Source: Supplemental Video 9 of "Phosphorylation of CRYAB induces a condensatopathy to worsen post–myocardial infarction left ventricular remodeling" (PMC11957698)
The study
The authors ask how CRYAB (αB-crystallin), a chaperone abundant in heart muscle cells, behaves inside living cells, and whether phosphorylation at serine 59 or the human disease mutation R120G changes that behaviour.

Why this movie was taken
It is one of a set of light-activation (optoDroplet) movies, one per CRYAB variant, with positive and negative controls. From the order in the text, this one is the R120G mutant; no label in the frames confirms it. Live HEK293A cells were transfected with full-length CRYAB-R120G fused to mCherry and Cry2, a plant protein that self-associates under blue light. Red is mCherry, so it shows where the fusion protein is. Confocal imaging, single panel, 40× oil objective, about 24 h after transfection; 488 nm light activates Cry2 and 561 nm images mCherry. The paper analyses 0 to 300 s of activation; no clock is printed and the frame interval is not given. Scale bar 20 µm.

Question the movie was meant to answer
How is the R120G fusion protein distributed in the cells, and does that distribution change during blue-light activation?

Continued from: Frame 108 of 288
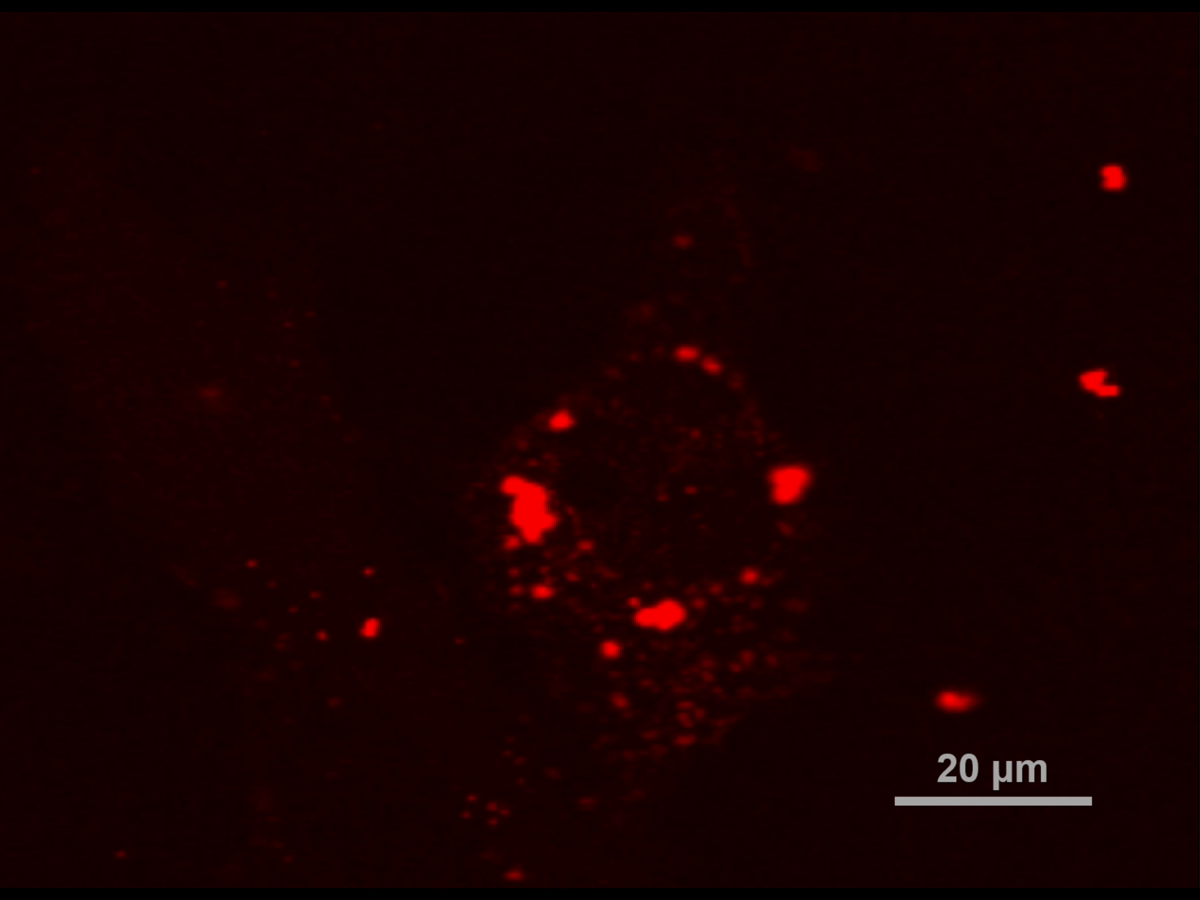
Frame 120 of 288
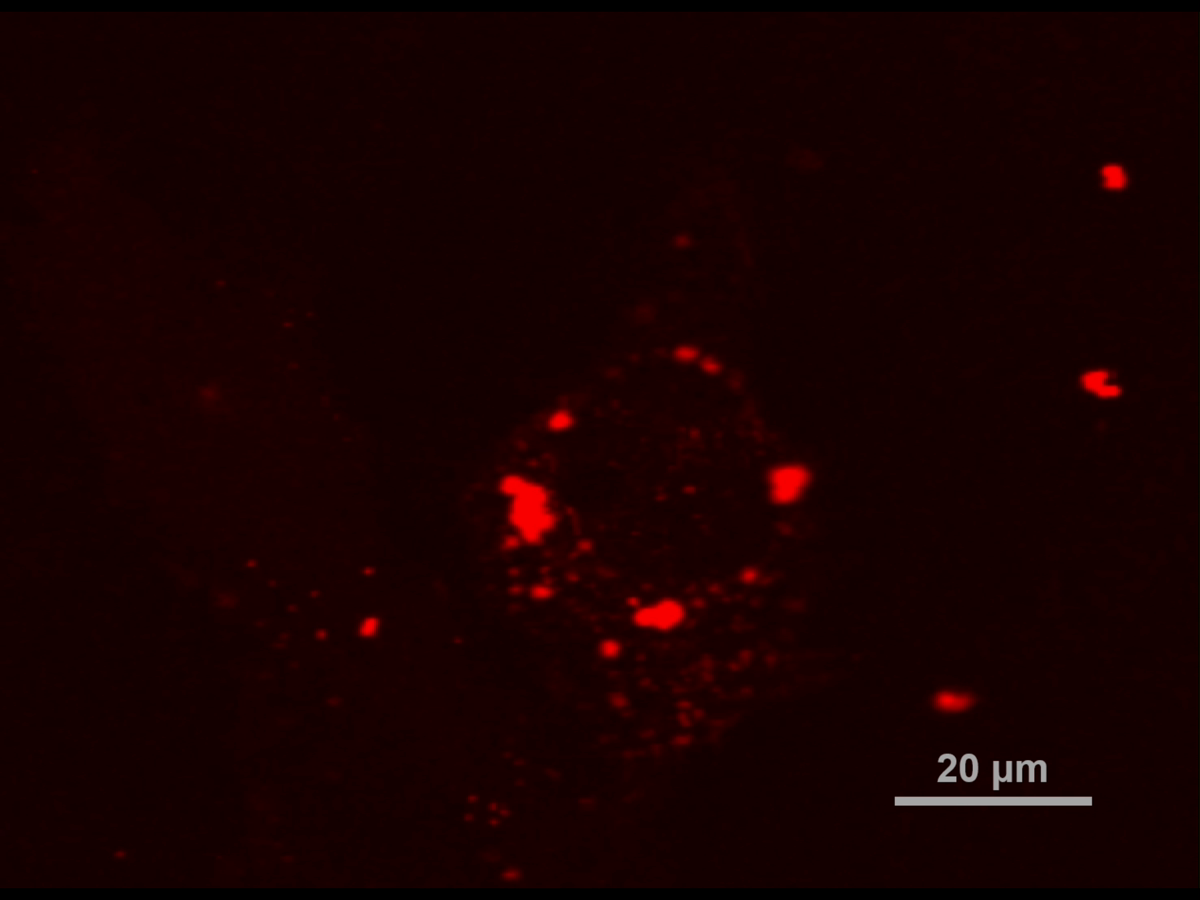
The CRYAB-R120G assemblies still do not visibly respond to activation. In the central cell the lobed bodies and paired rim puncta are unchanged, the small punctum beside the lower perinuclear body remains separate, and no lasting new puncta form there or in the dim neighbour. With the light still on, little fusion protein is probably free to join assemblies large enough to resolve.

The isolated bodies beyond the central cell again move slightly. The cleft one, which held still over the last interval, shifts by about 0.2 µm and keeps its cleft, while the lowest one shifts a similar distance the opposite way. Whole-field drift would not move them in opposite directions, so they are probably loosely held, though scan distortion could contribute at this scale. A body that moves without losing its cleft fits a stiff particle, but this remains weak evidence about aggregates inside living cells.

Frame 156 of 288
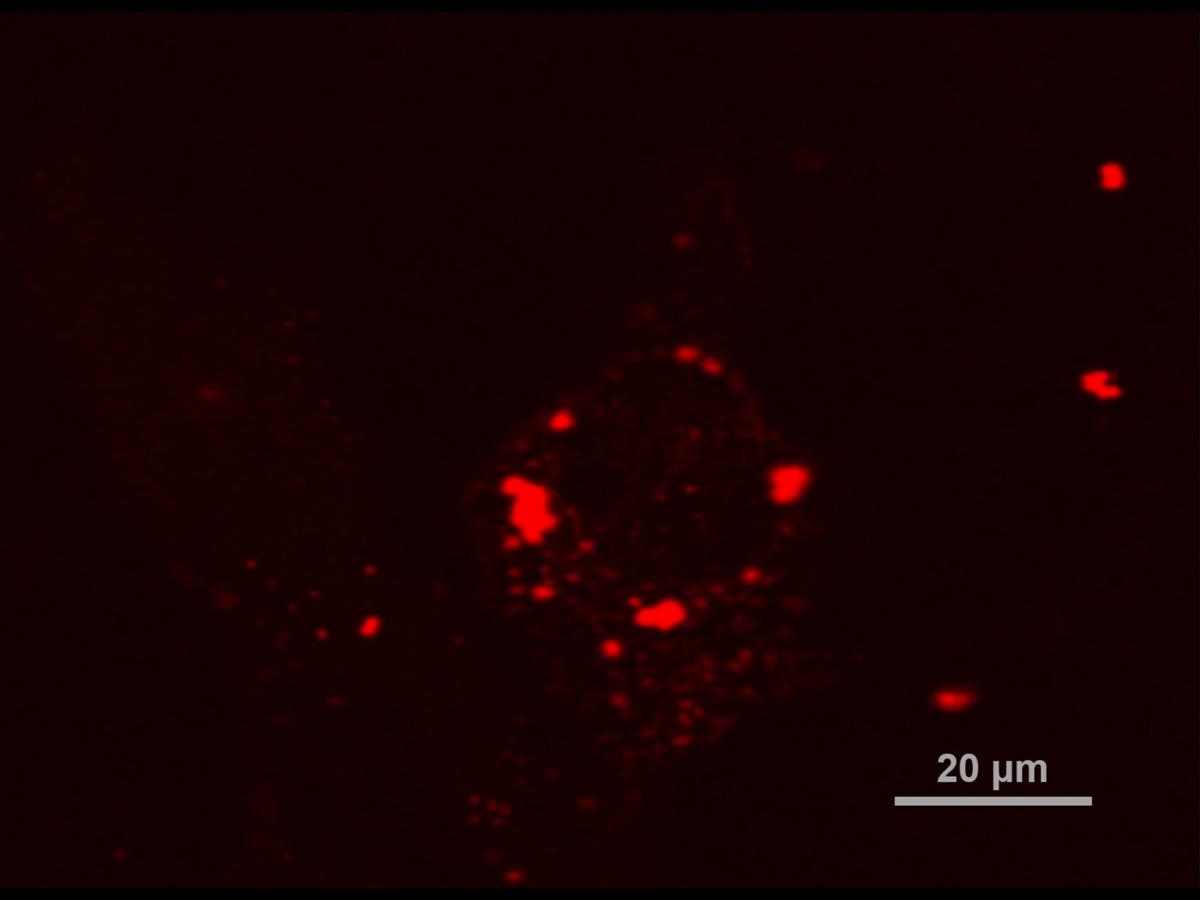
The CRYAB-R120G assemblies remain in the same state past the movie's midpoint, roughly 160 s in if the frames span the analysed 300 s evenly. The central cell's large bodies keep their lobes, the rim pair stays separate, and neither this cell nor the dim neighbour gains lasting new puncta. Slow recruitment that needed only more time now looks less likely, though growth inside the clipped bodies could still go unseen.

The crowded small puncta in the cytoplasm below the presumed nucleus shift slightly relative to one another, while the large bodies stay put. Cytoplasmic jostling or small changes in depth could cause this. The crowd does not visibly coarsen into fewer, larger bodies, as fluid droplets might if they met freely or exchanged protein readily. Restricted contact and slow exchange of tightly held mutant protein are both plausible reasons, and this movie cannot separate them.

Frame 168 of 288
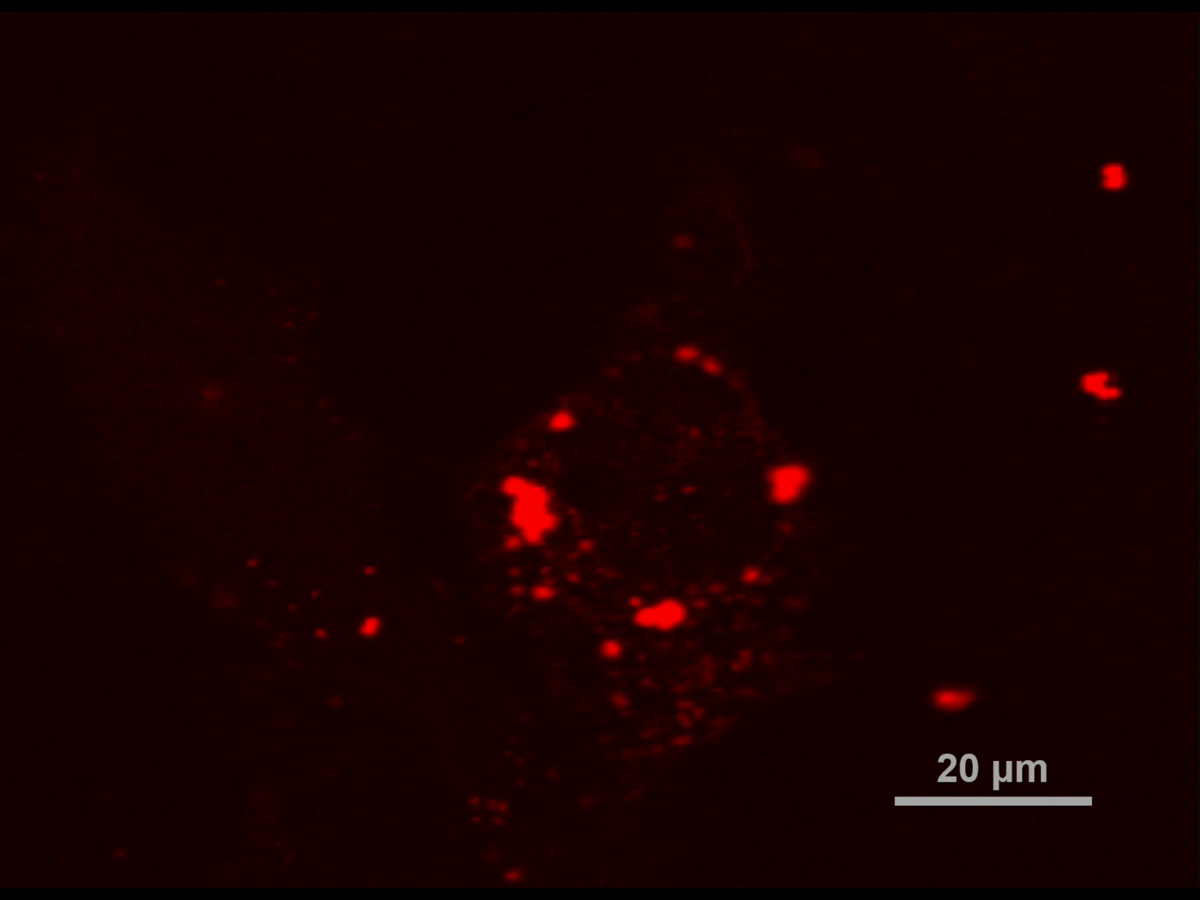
The CRYAB-R120G assemblies again show no visible response to activation. The central cell's large bodies keep their lobes, the rim pair stays apart, and no lasting new puncta form there or in the dim neighbour.

In the sparse cluster below the central cell's main body, one punctum slips by about half a micron to lie beside its nearest neighbour. Their centres end about 1 µm apart, close to touching at this resolution, and both remain distinct. This is a nearer approach than most puncta here achieve, yet nothing merges. It weakly favours non-fluid or coated assemblies, because a gap or a difference in depth could still separate the two. The other members shift little, so puncta that are restrained but not rigidly fixed remain the better description. The faint strand in the cell's upper extension also stays thin, without visibly beading into puncta. If it contains soluble fusion protein, the amount is probably too low for Cry2 contacts to build resolvable condensates, but it could equally be small, already bound assemblies lying along the cell edge.

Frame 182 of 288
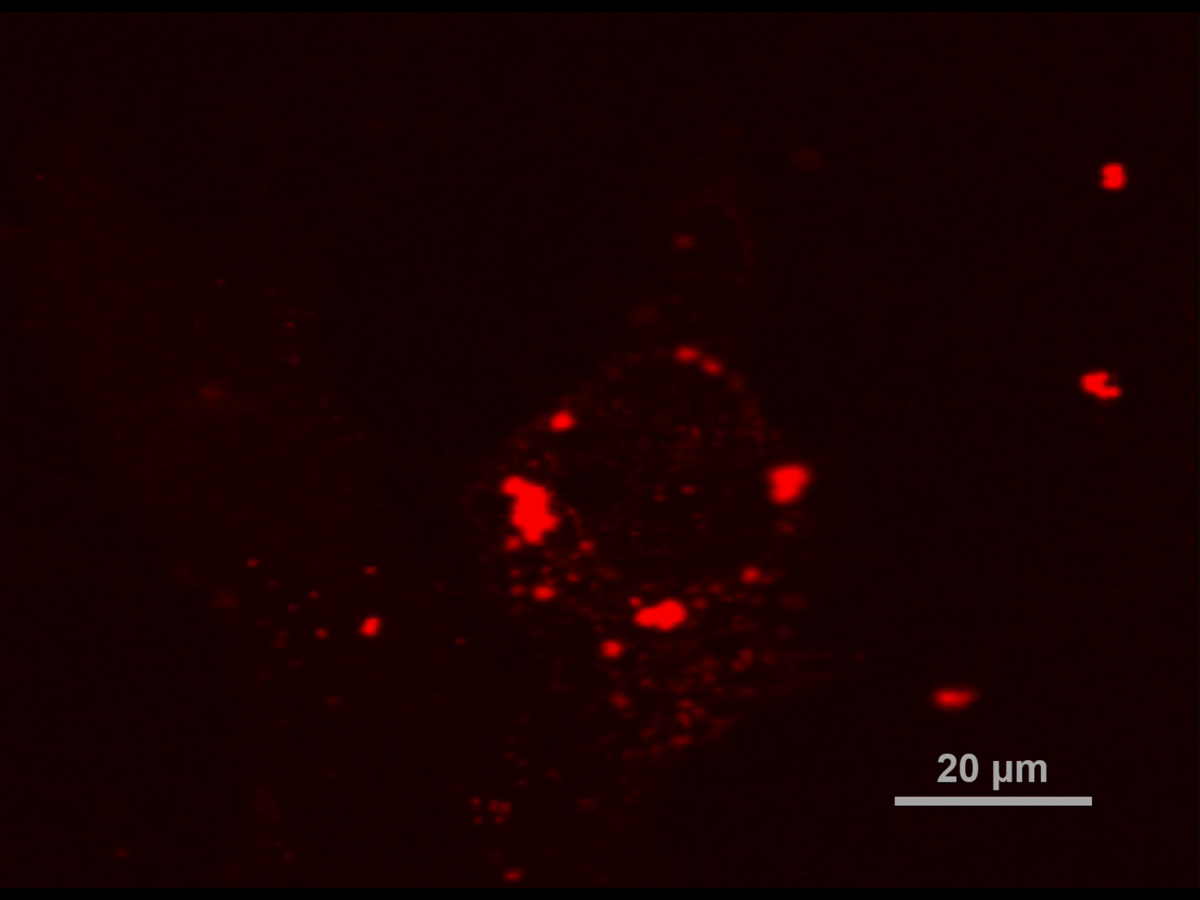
The CRYAB-R120G assemblies still do not visibly respond to activation, now about 190 s in if the frames span the analysed 300 s evenly. The central cell's large bodies keep their lobes, the rim pair stays apart, and no lasting new puncta appear there or in the dim neighbour. Most of the resolvable fusion protein therefore probably remains in assemblies that formed before the movie began.

The strand in the central cell's upper extension looks fainter at the end of this interval, but no puncta appear along it. Light-driven condensation would be expected to leave brighter spots as the diffuse signal fell, so a small focus change, bleaching or flicker explains this better than recruitment. The sparse cluster below the main body also shifts by a few tenths of a micron without obvious merging, which suggests that its puncta are restrained but not rigidly fixed in the cytoplasm.

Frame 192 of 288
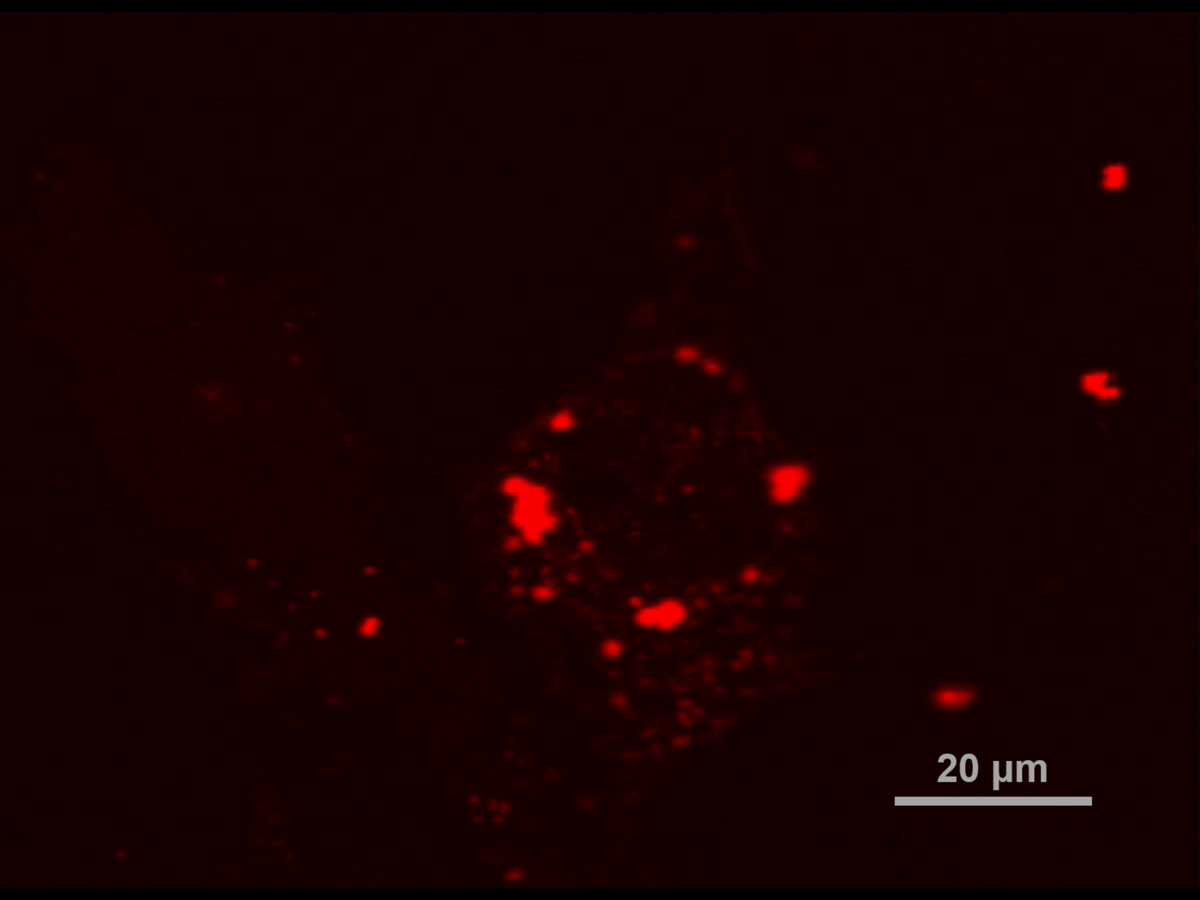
The CRYAB-R120G assemblies still show no visible response to activation, about 200 s in if the frames span the analysed 300 s evenly. The central cell's large bodies keep their lobes, the rim pair stays apart, the sparse cluster below the main body keeps its arrangement, and no lasting new puncta form there or in the dim neighbour.

The strand in the central cell's upper extension is discernible as a thin, continuous line, but it has not brightened over the interval. Its signal stays well below that at the start of the movie, while the haze in both cells has also fallen. Gradual bleaching with some focus change therefore remains a likely cause, with flicker on top; recruitment is unlikely because no brighter spots replace the lost signal. The strand has still not beaded into puncta. If it follows the cell edge, as its shape suggests, its signal could be a little soluble or already bound fusion protein in thin cytoplasm, too sparse for Cry2 contacts to build resolvable condensates.

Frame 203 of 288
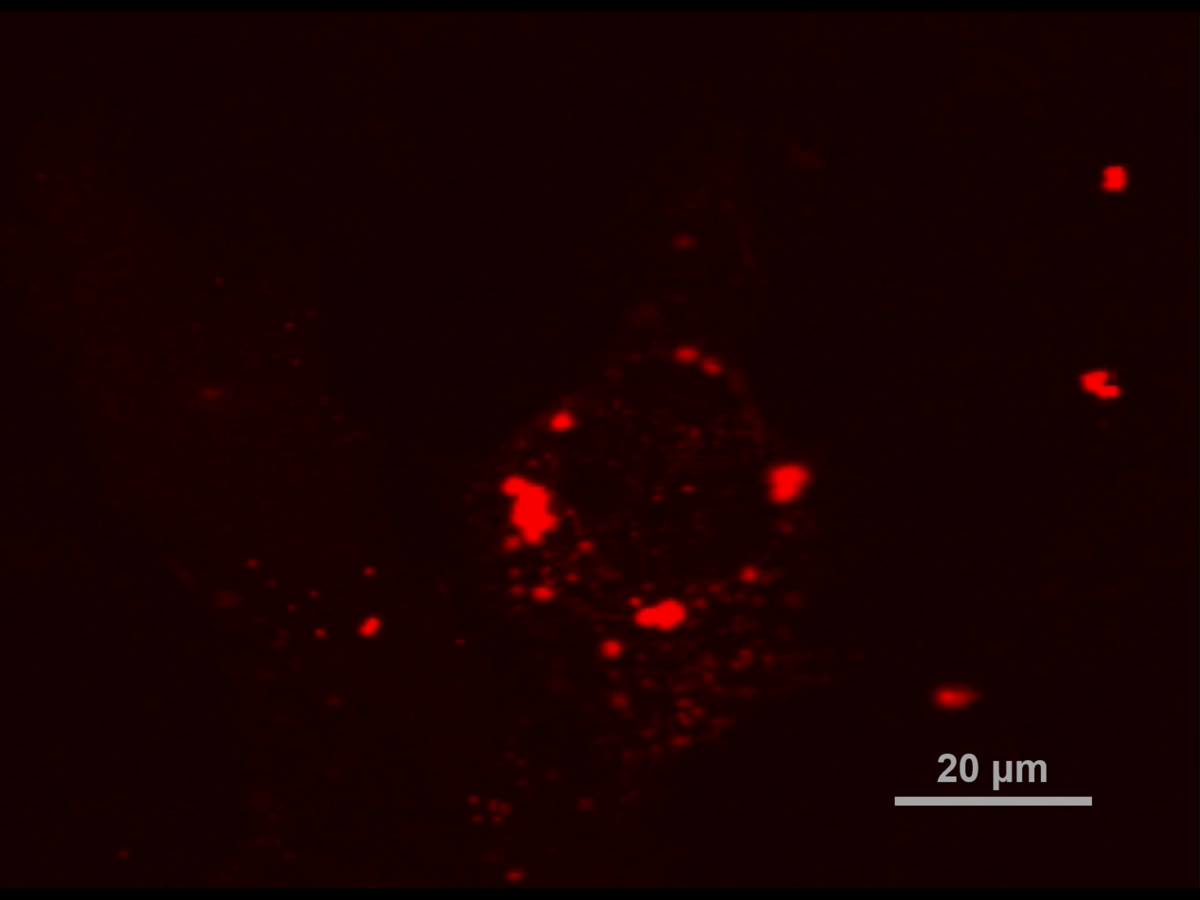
The CRYAB-R120G assemblies still show no visible response to activation, about 210 s in if the frames span the analysed 300 s evenly. The central cell's large bodies keep their lobes, the rim pair stays apart, and no lasting new puncta form there or in the dim neighbour. The strand in the upper extension fades and returns within the interval and is faint again at its end, which supports flicker over recruitment.

A faint band of fusion protein along the nuclear rim, between the rim pair and the notched body, offers a local check. If that body were drawing in nearby soluble protein, the band should thin beside it, yet it persists without obvious loss or beading. Its protein may therefore be already bound or too dilute for Cry2 contacts to condense, although a small loss replenished from elsewhere in the cell would be missed.

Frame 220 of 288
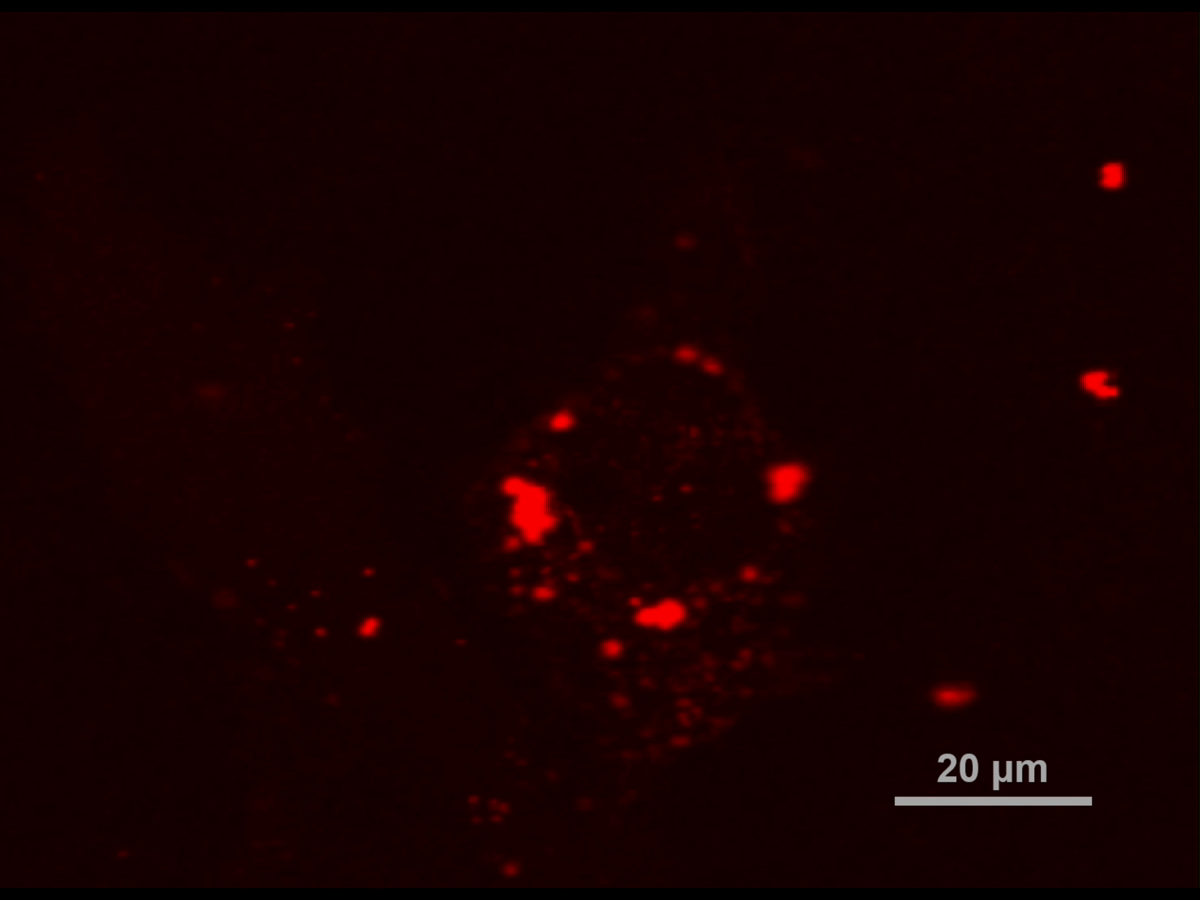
The CRYAB-R120G assemblies still show no visible response to activation, about 230 s in if the frames span the analysed 300 s evenly. The central cell's lobed bodies keep their outlines, the rim pair stays apart, and the faint band between that pair and the notched body persists without beading. Neither this cell nor the dim neighbour gains lasting new puncta, so light is probably still finding little protein free to build resolvable condensates.

The lowest punctum beneath the central cell shifts by roughly 0.7 µm toward the cell body, mostly late in the interval, while the sparse cluster just above it keeps its arrangement. This is the punctum that stepped a similar distance away much earlier, and it now largely retraces that step. A particle moving back and forth within a small cage, or on a loose tether, fits this better than sustained transport, though short motor-driven steps in both directions remain possible. The punctum meets no neighbour, so the move shows that restraint is incomplete but says nothing about whether these assemblies can fuse.

